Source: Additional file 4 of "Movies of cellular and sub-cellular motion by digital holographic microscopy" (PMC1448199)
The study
The authors build an off-axis digital holographic microscope (532 nm pulsed laser, CCD camera), record holograms of microbes and cells, and compute amplitude and phase images from each hologram, with the focus set numerically afterwards.

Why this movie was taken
It is the phase version of one recording of a living paramecium with euglenas; the hologram and amplitude versions are separate files. Species are not given, and no stain or label is described. Single panel. Grey level reports the optical phase of the transmitted light, which depends on optical thickness (refractive index and physical thickness). The phase appears wrapped, so abrupt black-white borders would be 2π jumps, not structures. Reconstruction distance was adjusted over a 20 µm range, aiming to keep the paramecium in focus. Laser and camera were triggered at 20 Hz, but the movie's frame interval is not stated; about half of the 76 frames are repeats. No clock or scale bar; field size is not stated for this movie.

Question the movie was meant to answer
What can be seen of moving, unstained microbes in numerically focused phase images, and how do their position and appearance change over time?

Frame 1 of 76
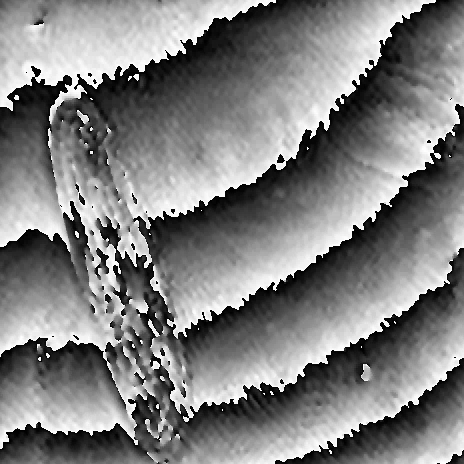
A paramecium, a large single-celled ciliate, lies across the field as a slender, intact body with one rounded end in view and the other running to the edge. In ciliates generally, thousands of beating cilia drive the cell forward in a helix. A firm pellicle keeps the body streamlined, an oral groove sweeps food into vacuoles, contractile vacuoles expel water, and calcium entry through the ciliary membrane reverses the beat so the cell backs up. Euglenas, much smaller, swim with a flagellum. One may already be present: at the field edge away from the paramecium, two faint curved lines disturb the phase, and in the amplitude version of the same recording they outline an out-of-focus, elongated body.

Nothing is stained, so contrast comes from how much the cell's protein-rich cytoplasm delays light relative to water. The movie asks what this shows of free-moving cells; the broad bands in the surrounding water are wrapped phase, not structure.

The paramecium's smooth, continuous outline suggests an undamaged cell. Its cytoplasm is optically uneven, more even near the rounded end and coarsely mottled along the rest of the body, probably from food vacuoles, granules and crystals, although phase wrapping exaggerates the speckle. Neither cilia nor nuclei can be made out, and the small indentation beside the rounded end is only a possible oral feature. Whether the cell is swimming, and which end leads, must come from later frames.

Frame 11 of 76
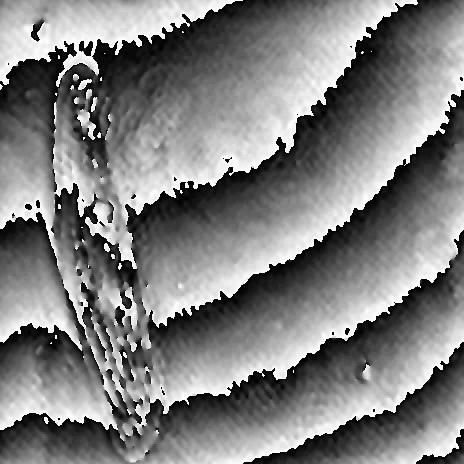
The paramecium is swimming, with its rounded end leading. That end advances by 5–8% of the body length at a fairly even pace, while the tapered rear comes fully into view and swings sideways, leaving the cell gently bowed. Advance along the long axis with a swing in heading fits propulsion by coordinated ciliary beating, although the cilia are not resolved.

Two smaller, out-of-focus cells, probably euglenas, also move. The one at the far edge slips out of the field. Another enters beyond the paramecium's front and travels the opposite way, faint in the phase but clear in the amplitude version of the recording, until it lies close beside the front flank. Cells heading different ways while specks stay put cannot all be carried by one current.

The paramecium's internal pattern changes too: a patchy strip lengthens behind the leading end, and the rear mottling lines up into lengthwise streaks. Rolling about the long axis, as paramecia do when they swim in a helix, is a likely cause, but refocusing and phase wrapping contribute. A rounded body now visible in the front half of the phase image is present throughout the interval in the amplitude version, so it is a real structure and not newly formed; it could be a contractile vacuole, food vacuole or crystal.

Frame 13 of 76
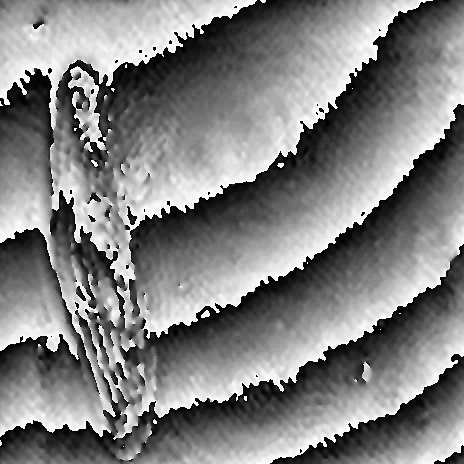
The paramecium makes almost no forward progress in this short interval: its rounded front stays nearly in place, while the tapered rear shifts slightly sideways, by a few percent of body length at most. So the advance seen earlier is not steady from frame to frame. A small turn or continued rolling under ciliary beating would fit, but so would a slight drift of the rear.

The smaller cell, probably a euglena, keeps moving back along the paramecium's front flank and now shows as a mottled patch beside it. The paramecium neither backs up nor swerves as it passes. The small cell is out of focus, so it may lie at another depth and never touch.

The rounded body in the front half is no longer distinct in the phase, where an irregular patch takes its place, but in the amplitude version of the recording it stays bright at the same place in the cell. So it has not emptied or rolled out of view; the wrap borders have moved and probably hide it. The lengthwise streaks persist at the rear, so much of that cytoplasm keeps its arrangement.

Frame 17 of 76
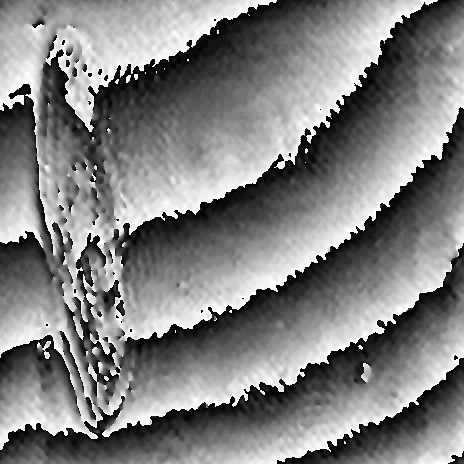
The paramecium resumes swimming with its rounded end leading, advancing somewhat under a tenth of a body length, spread over the whole interval rather than in one jump. The rear follows but also slides sideways more than the front, so the long axis turns by a few degrees. A thrust along the axis with a sideways swing is what ciliary beating on a helical path would give.

The smaller cell draws level with the rounded body midway, overlapping the paramecium's flank and roughening the phase there, and can no longer be followed by the end. The paramecium does not reverse as it goes by, so this close pass brings no visible avoiding reaction; with the small cell out of focus, contact is not shown.

The streaks at the rear now survive mainly along one flank, and the rest breaks into granular patches, probably because rolling or refocusing changes what is seen. The wedge behind the leading end meets a phase-wrap border and need not be an organelle. The rounded body is obscured in the phase but moves forward with the cell in the amplitude version, still over a third of the way back, so it shows no contractile cycle here.

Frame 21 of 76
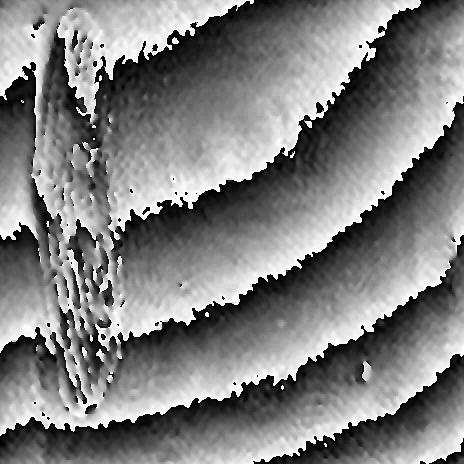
The paramecium keeps swimming with its rounded end leading, advancing about 5% of a body length, most of it early in the interval before it slows. The front now swings to one side while the rear swings to the other, so the long axis turns by a few degrees about a point within the body. A speck nearby stays put, so drift explains this poorly. Uneven thrust from cilia around the body, as on a helical path, probably does.

The lengthwise streaks, recently confined to one flank, now span much of the rear, which fits rolling. They may be aligned cytoplasm or, more speculatively, surface ciliary rows.

A rounded body becomes distinct again in the phase, over a third of the way back, and travels with the cell. The amplitude version of the recording shows it there all along, so it has not refilled; the wrap borders have moved clear of it. Its position would suit an anterior contractile vacuole, and a fainter bright spot toward the rear would suit a posterior one, but a food vacuole or crystal could look the same.

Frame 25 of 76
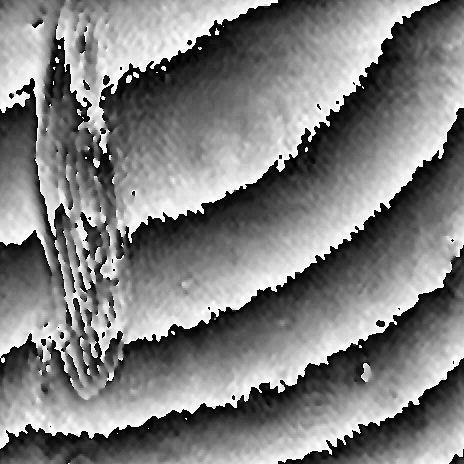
The paramecium keeps swimming forward, advancing about 4% of a body length at a fairly even pace and carrying its rounded front to and slightly past the edge of view. The rear swings slightly one way and then partly back, a small wobble that a helical path driven by cilia would produce.

The rounded body moves forward with the cell and then fades in the phase, but the amplitude version shows it undimmed, still near the midline at the same fraction of the body length. So it neither empties nor rolls out of view; phase wrapping hides it. A body that stays near the midline also gives no sign of a large roll, unless it lies on the cell's axis. The streaks spread forward into mid-body and run more continuously along one flank, which could still mean a modest roll.

Only about half a dozen streaks cross the rear, whereas related paramecia carry about 64–73 ciliary rows [PMC9143557], so my earlier suggestion of individual rows now looks unlikely. Aligned cytoplasm, or coarser surface relief sharpened by wrapping, is more probable.

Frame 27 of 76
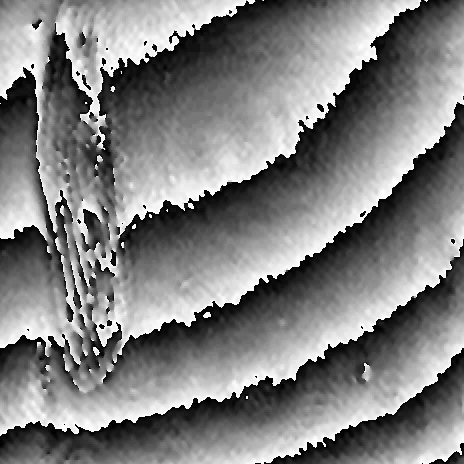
The paramecium keeps swimming forward at about its recent pace: its rear tip advances roughly 2% of a body length, with little sideways swing. Two specks in the nearby water stay put, so the cell is moving relative to its surroundings, which fits continued ciliary thrust better than drift.

The streaks that had spread into mid-body fade, leaving that region smoother, while those on one flank of the rear half persist and the other flank stays patchy. Further rolling could turn a different face into view. However, the wrap borders in the open water shift over the same interval, so an overall phase offset could redraw the same cytoplasm. The earlier forward spread of streaks is therefore weaker evidence for rolling than I suggested.

The streaks that survive at the rear probably mark real optical relief, in aligned cytoplasm or at the surface. The rounded body stays hidden in the phase but persists, bright and in place, in the amplitude version. A contractile vacuole between expulsions would look steady too, so its persistence alone does not identify it.

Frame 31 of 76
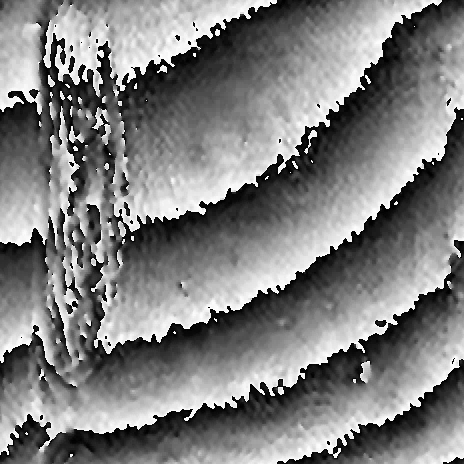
The paramecium slows to a halt. It gains about 2–3% of a body length in the first part of the interval and then nothing, while its front half swings slightly to one side and its rear to the other, a turn of no more than a few degrees. A bright speck in the water stays put, so a current carrying everything along would not explain this. Forward ciliary thrust has probably weakened, although the beat is unseen and no obstacle is visible.

Streaks and mottling spread through the front half, which had looked smooth, while the rear streaks break up and run less continuously. The wrap borders shift only modestly, so rolling that exposes another face is a likely cause, though refocusing could contribute. An elongated dark patch persists at mid-body, but it lies in line with a wrap border and cannot be called an organelle.

The arc near the field edge beyond the rear is no new cell. It fits the outline of the paramecium's own front, which has passed the edge of view and is carried round to the opposite edge by the reconstruction.

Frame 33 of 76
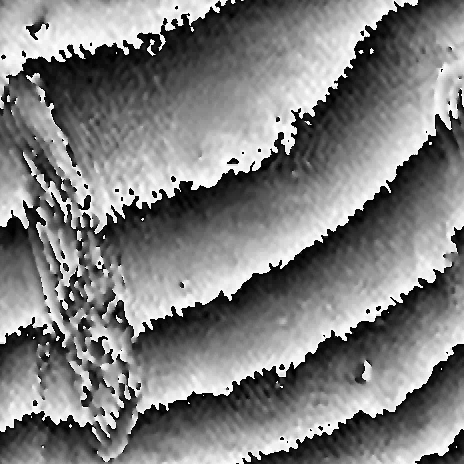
The paramecium backs up: its tapered rear now leads, retreating about a fifth of a body length, while the rounded front swings toward one side and partly crosses the side edge of view, turning the long axis by more than ten degrees. Specks in the nearby water stay put, so the cell is moving itself. The step dwarfs its recent forward progress, which had just stopped; a gap in recording could exaggerate the speed.

This looks like the start of an avoiding reaction. In other paramecia, a touch to the front or another stimulus opens calcium channels in the ciliary membrane, and the calcium reverses the ciliary beat; such reactions also occur spontaneously [PMC9946239]. Here neither trigger nor beat is visible, so that mechanism is inferred.

The front looks narrower and smoother, and the rear half broader and coarsely mottled, possibly because the cell has also rolled.

The curved pattern that appears at the far side edge is not an arriving cell. It is the missing piece of the paramecium's own front, carried across by the reconstruction; the arc that had stood for the front near the lower end of the body is gone, now that the front has withdrawn.

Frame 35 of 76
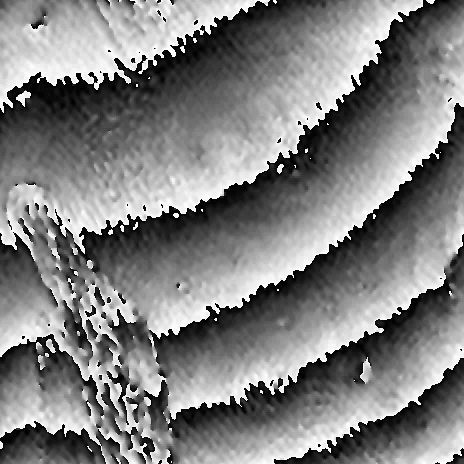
The paramecium keeps backing up and probably speeds up: its rounded front retreats by more than a quarter of a body length, against about a fifth before, and its tapered rear leaves the field. Specks in the nearby water again stay put, so this is active reverse swimming. Two successive backward steps strengthen the case for an avoiding reaction, in which calcium in the cilia would keep the beat reversed until it is removed, although neither beat nor trigger is visible. The front part of the body also tilts by roughly another ten degrees, so the cell is changing heading as it retreats.

Lengthwise streaks now reach almost to the front, behind a smooth cap, while a smoother patch appears along one flank at mid-body. Rolling probably exposes another face; the patch could be a vacuole or the oral region, but wrapping prevents a choice.

The curved pattern at the far side edge vanishes as the whole front returns to view. New mottling at the edge the paramecium had been approaching is its own rear: the streaks continue the body across the opposite edge, where it has just left, so they are a carry-over in the reconstruction and not another cell.

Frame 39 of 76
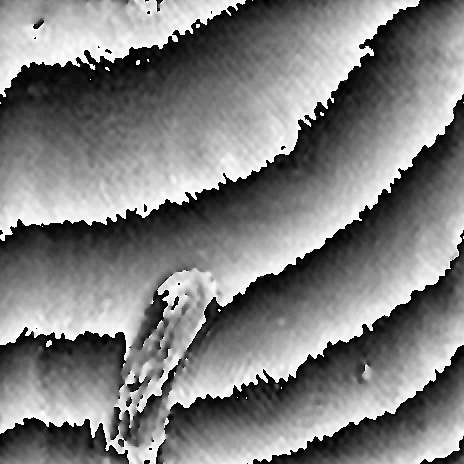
The paramecium stops retreating and turns. Its rounded front first backs up by a little more than a body width while swinging across. It then moves about another body width almost entirely sideways, with little further retreat. The visible long axis rotates by roughly 40–50° in total, far more than the earlier wobbles, while a bright speck in the water stays put. Backing up, slowing and swinging the front fits the later phase of an avoiding reaction. In other paramecia, groups of cilia revert to their forward-swimming stroke at different times as calcium falls [PMC9946239], so the anterior end swings around while the posterior stays nearly still [PMC8208649]. The pivot is out of view, and renewed forward swimming is not yet seen.

A smooth strip between streaked and granular flanks appears midway and then gives way to oblique streaks, probably because the cell rolls; it could be the oral groove. The body also looks slightly bent.

The mottling at the opposite field edge fades as the paramecium turns, as expected if it is the cell's own out-of-field rear carried over by the reconstruction and not another organism.

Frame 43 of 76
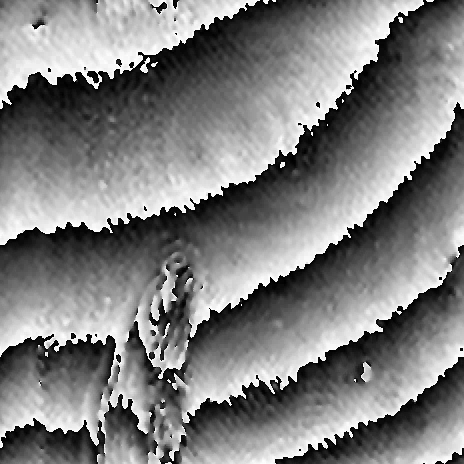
The paramecium briefly moves forward, then swings its front back across, so it has stopped retreating but has not settled on a course. The front first advances by roughly half a body width while veering to one side, then moves about half a body width back the other way with hardly any retreat. A bright speck in the water stays put. In other paramecia, the front sweeps round during an avoiding reaction as the ciliary beat recovers unevenly; this reversal of swing fits that, although the beat is unseen.

The front now looks narrow, with faint rings around its tip, probably because it has tilted out of the focal plane, as a sweep in three dimensions would cause. Farther back, the cell appears about half again as broad, and a smoother strip separates its streaked part from one flank. The amplitude version shows a single outline enclosing both, so a second cell alongside is unlikely. Rolling that exposes a wider face explains this best, and the strip could be the oral groove, but wrapping prevents a firm identification.

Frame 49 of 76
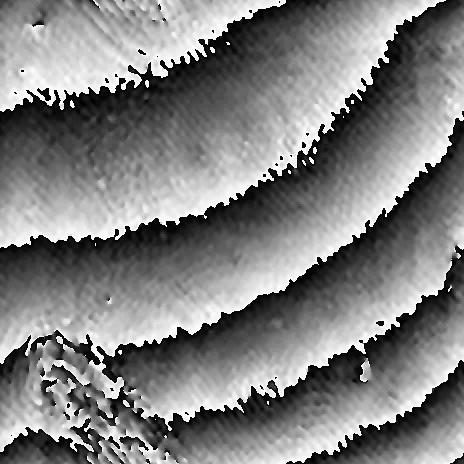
The paramecium sweeps its front round in one sustained turn, so the avoiding reaction is still in its reorienting phase. The front moves about two body widths, always toward the same side and mostly across the long axis, with modest retreat. The axis turns by roughly 50° at a fairly even rate. A bright speck in the water stays put, so the cell is turning itself. In other paramecia, anterior and posterior cilia revert at slightly different times as calcium falls [PMC9946239], and asymmetric beating swings the front; that is probably happening here. Forward swimming has not resumed.

The smoother strip narrows, shifts within the body and becomes streaked, and the tip loses its rings and looks blunt. This favours a single cell rolling as it turns; an oral groove passing out of view would fit, but is not identified.

Streaks at the opposite field edge turn in step with the paramecium and line up with its cut-off body, so they are the out-of-field part of the same cell, carried over by the reconstruction.

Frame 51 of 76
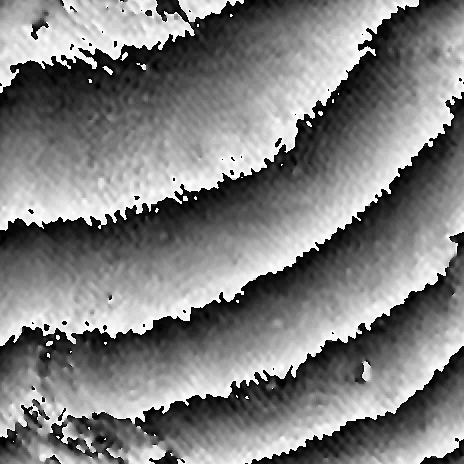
The paramecium is still reorienting: its front swings further in the same direction, reaching the side edge of the field. The mottled body now lies low, its visible flank tilted roughly 20° closer to the field edge, and the blunt tip has moved about a body width from its former position. The amplitude version shows the dark body running unbroken to the side edge, so the swing is real and not just a loss of focus. A bright speck in the water stays put, so the cell is moving itself. In other paramecia, such a swing continues until the cilia regain a uniform forward-swimming stroke; here neither the beat nor renewed forward swimming can be seen.

The tip is not cleanly outlined, probably because it is at the edge and also tilted out of focus, so any retreat is uncertain. The coarse texture also looks partly smoothed, which tilt, rolling or the shifting phase borders could each explain. Nothing indicates damage or a contractile vacuole emptying.

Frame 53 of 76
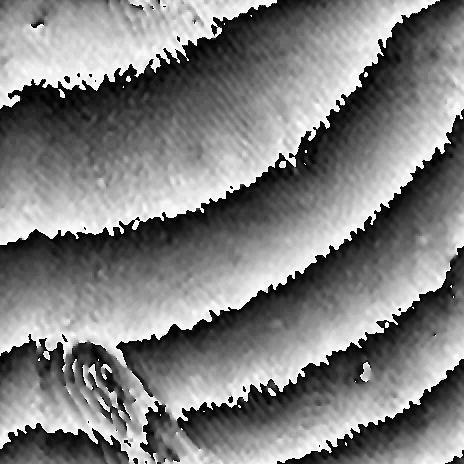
The paramecium reverses its swing: the rounded front comes back inward from the field edge and into sharp view, with the long axis roughly 20–30° steeper than before. A bright speck in the water stays put, so the cell has moved itself. A front that sweeps one way, blurs, and then returns in focus fits the conical sweep of an avoiding reaction seen from the side, with the tip tilting in depth while the ciliary beat is still uneven. A short forward push could contribute, and with the rear out of view, sustained swimming on a new heading is not shown.

The intact, smooth tip means the earlier loss of outline was tilt, defocus or the field edge, and not damage. Nested, elongated loops fill the front. They probably trace optical thickness across a rounded, granule-filled body as wrapped contours, so the small ring within them cannot be called a vacuole.

Streaks at the opposite field edge steepen along with the cell, as expected if they are its out-of-field part carried over by the reconstruction.

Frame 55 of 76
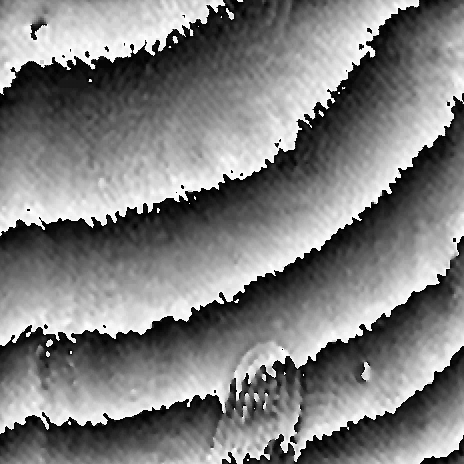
The paramecium makes its largest visible turn yet, so the avoiding reaction is still reorienting it. The rounded front swings about two and a half body widths across the field, almost entirely sideways, and the long axis rotates by roughly 40°, continuing the steepening seen last time. The part of the body at the field edge shifts only about half as far as the front, which places the pivot toward the unseen rear. A bright speck in the water stays put, so this is not drift. In other paramecia, cilia recovering unevenly from reversal push the front round in this way. Forward swimming on a new heading is not yet shown, and the path between these two positions was not seen.

The nested loops give way to a smooth cap and broken, lengthwise rows of patches, probably because the cell rolled as it swung, although tilt and wrapping contribute. Some grain stays where the front had been, so the similar grain I linked to the defocused tip earlier was probably not part of the cell.

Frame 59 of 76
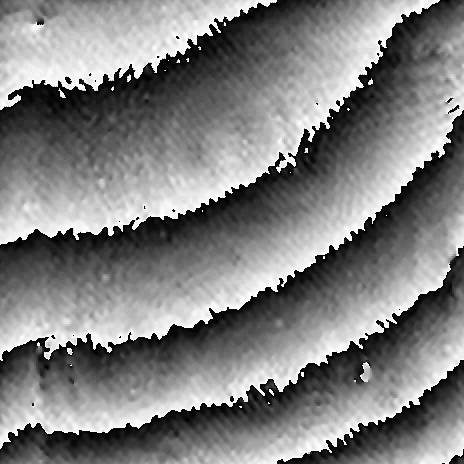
The paramecium leaves the field, withdrawing as it turns rather than swimming forward on a new heading. Its front first swings a little more than a body width across the field while drawing back by somewhat over half a width, then the whole cell is gone. The bright speck in the water stays put, so the cell has moved itself. Backward movement together with a swing suggests that some cilia were still beating in reverse, or that the body was pivoting about its unseen rear. The raw hologram still carries fringes at the corner nearest the exit, so the cell has probably slipped just outside the field and not sunk out of focus. Its final heading and speed are unknown, and the avoiding reaction is not seen to finish.

Nothing is left where the body lay, so there is no sign of shed material or lysis.

The streaks carried over at the opposite field edge move and then disappear along with the paramecium. New faint mottling at the side edge nearest that corner is probably the last of this carry-over; it cannot be called a euglena.

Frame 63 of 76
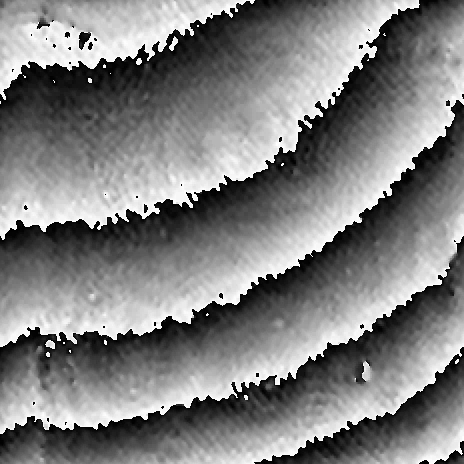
A small, elongated cell, probably a euglena, begins to enter the field past the corner mark, while the paramecium stays out of view. In the phase it is only a few dark flecks, which start beside the mark midway through the interval and lie farther from it by the end. In the amplitude version of the recording they belong to the edge of a slender body moving in. No flagellum, chloroplast or eyespot can be made out, so the identity is tentative.

The interval shows neither the end of the paramecium's avoiding reaction nor a return on a new heading. In other paramecia, forward swimming resumes once calcium in the cilia has fallen, but here that could only be happening out of view. The faint mottling left at one edge after its departure weakens and does not move inward, so it is not an approaching cell.

The bright speck has not moved, even after a large swimmer stirred the water. It is probably stuck to the glass or optics, so my repeated use of it to rule out drift was too strong; the cell's reversals and turns are better evidence of active swimming.

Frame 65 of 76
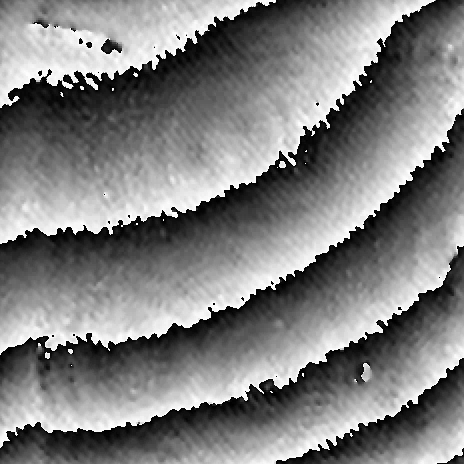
The small elongated cell, probably a euglena, moves fully into the field beside the corner mark. In the phase it shows only as a short row of flecks ending in a compact dark patch, its leading part, which lies farther from the mark than before. The amplitude version outlines a complete slender body there, a little over a fifth as long as the paramecium. Its displacement runs along the body and mostly along the phase bands, so an overall phase offset cannot explain it. Directed entry along its own axis fits swimming, although a flagellum is not resolved and a current is not excluded on this evidence alone.

The paramecium remains out of view, so there is still no evidence that it has finished the avoiding reaction or resumed forward swimming. The space it occupied holds only smoothly varying phase and fine, fixed grain, with no debris that would suggest the cell was damaged as it left.

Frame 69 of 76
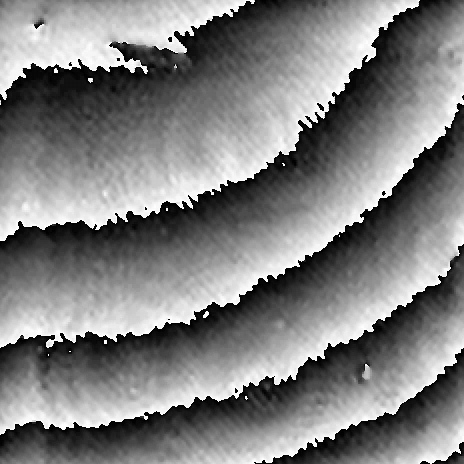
The small, elongated cell, probably one of the euglenas, keeps swimming into the field while the paramecium stays out of view. It moves as a unit, roughly along its own long axis, leaving the corner mark behind. It covers about three-quarters of its length unevenly: roughly a quarter in the first step and half in the second, though uneven recording could produce the same difference. Directed travel against fixed marks favours self-propulsion, although a current is not excluded. In Euglena gracilis, a single emergent flagellum propels the cell along a helical path while the body rotates about its long axis [PMC8075587]. No flagellum, chloroplast or eyespot can be made out here, so the identity rests on size, shape and motion.

The cell keeps its slender, elongated form, with no clear sign of the squirming shape changes some euglenas make; its ragged, broad-looking front in the phase comes from crossing a wrap border.

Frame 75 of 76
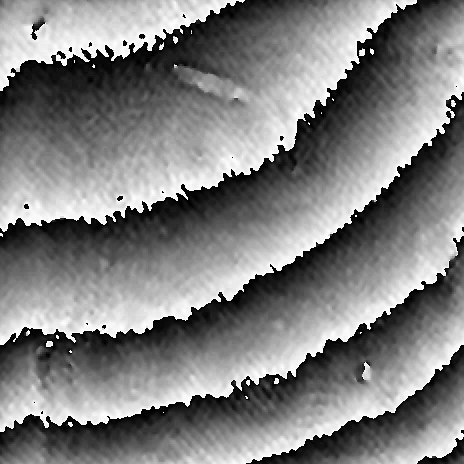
The small elongated cell, still probably a euglena, keeps swimming along its own long axis and slows at the end. It covers about three-quarters of its length: roughly a third in each of the first two steps, then about a sixth. Its heading turns by somewhat under 10°, mostly early, while fixed marks stay put, so self-propulsion remains likelier than drift. In other euglenas, the flagellum drives the cell along a helix; a weaker beat or a tilt in depth could explain the slowing, as could uneven spacing of the recorded frames, but no flagellum is resolved.

Now clear of the wrap border, the body shows a smoother, slender outline, narrowing slightly at the rear, which confirms that the broad front seen before was exaggerated by wrapping. Its length hardly changes, suggesting that the pellicle is holding its shape without squirming. A small phase spot near the front could be an organelle or storage granule, but cannot be identified.

The paramecium does not return, leaving its avoiding reaction unfinished in view.

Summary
A paramecium swims by coordinated ciliary beating and, in other work, backs up when calcium entering the cilia reverses the beat. Here cilia and calcium are unseen; the evidence is movement. No clock is shown, so times are frame numbers. From frames 1 to 29 the cell advanced unevenly, rounded end first, while its axis wobbled and its internal pattern changed, perhaps because it rolled on a helical path. One small, out-of-focus cell left the field by about frame 11, and another passed close along the paramecium's flank in frames 3–15 without provoking a reversal. The paramecium stalled in frames 29–31, then retreated in frames 33–35 by roughly a fifth, then over a quarter, of its length. Its front next swung one way until frame 41, with a brief forward movement, back by some 85° by frame 51, and across again until it left by frame 59. This resembles an avoiding reaction with a conical sweep; recovery was not seen. A small, elongated cell, probably a euglena, entered from frame 61 and swam along its axis to frame 75, at an uneven pace. Its flagellum was unresolved.

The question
The movie answers partly. It shows unstained cells' outline, heading, advance, reversal and turning: forward swimming in frames 1–29, retreat in 33–35, reorientation in 37–57, and the smaller swimmer in 61–75. Appearance changes too, but wrapped phase and refocusing can redraw the same cytoplasm: a rounded body that comes and goes in the phase stays visible in the amplitude version. Patterns at the opposite edges in frames 23–57 are parts of the paramecium itself, carried across the field by the reconstruction, and not other cells. No nucleus, cilium, flagellum or contractile vacuole can be confirmed, and the euglena is identified only by size, shape and motion. Absolute speeds cannot be given without scale and frame interval.

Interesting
First, the paramecium stalls just after its front passes the field edge, reverses, then swings both ways before leaving. It may have met an obstacle out of view, or reversed spontaneously, as paramecia also do [PMC9946239]; the small cell that passed earlier brought no immediate reversal. Reversal is near certain; the cause is unknown. Wider-field recording with calcium imaging, compared with mutants lacking ciliary calcium current, would test this.

Second, a rounded body over a third of the way back persists at a fixed place from frame 1 to about 31, with a fainter spot about a quarter of the length from the rear. The positions suit two contractile vacuoles, but food vacuoles or crystals would also fit; neither is seen to empty. Confidence in their identity is low. Longer, unwrapped recording of a held cell in media of different osmolarity should show periodic filling if they are contractile.

Third, about half a dozen lengthwise streaks come and go. They may be aligned cytoplasm or coarse surface relief; individual ciliary rows seem unlikely, since related paramecia carry about 64–73 [PMC9143557]. Confidence is low to moderate. Tomographic phase imaging with membrane or tubulin labelling could locate them while tracking roll.

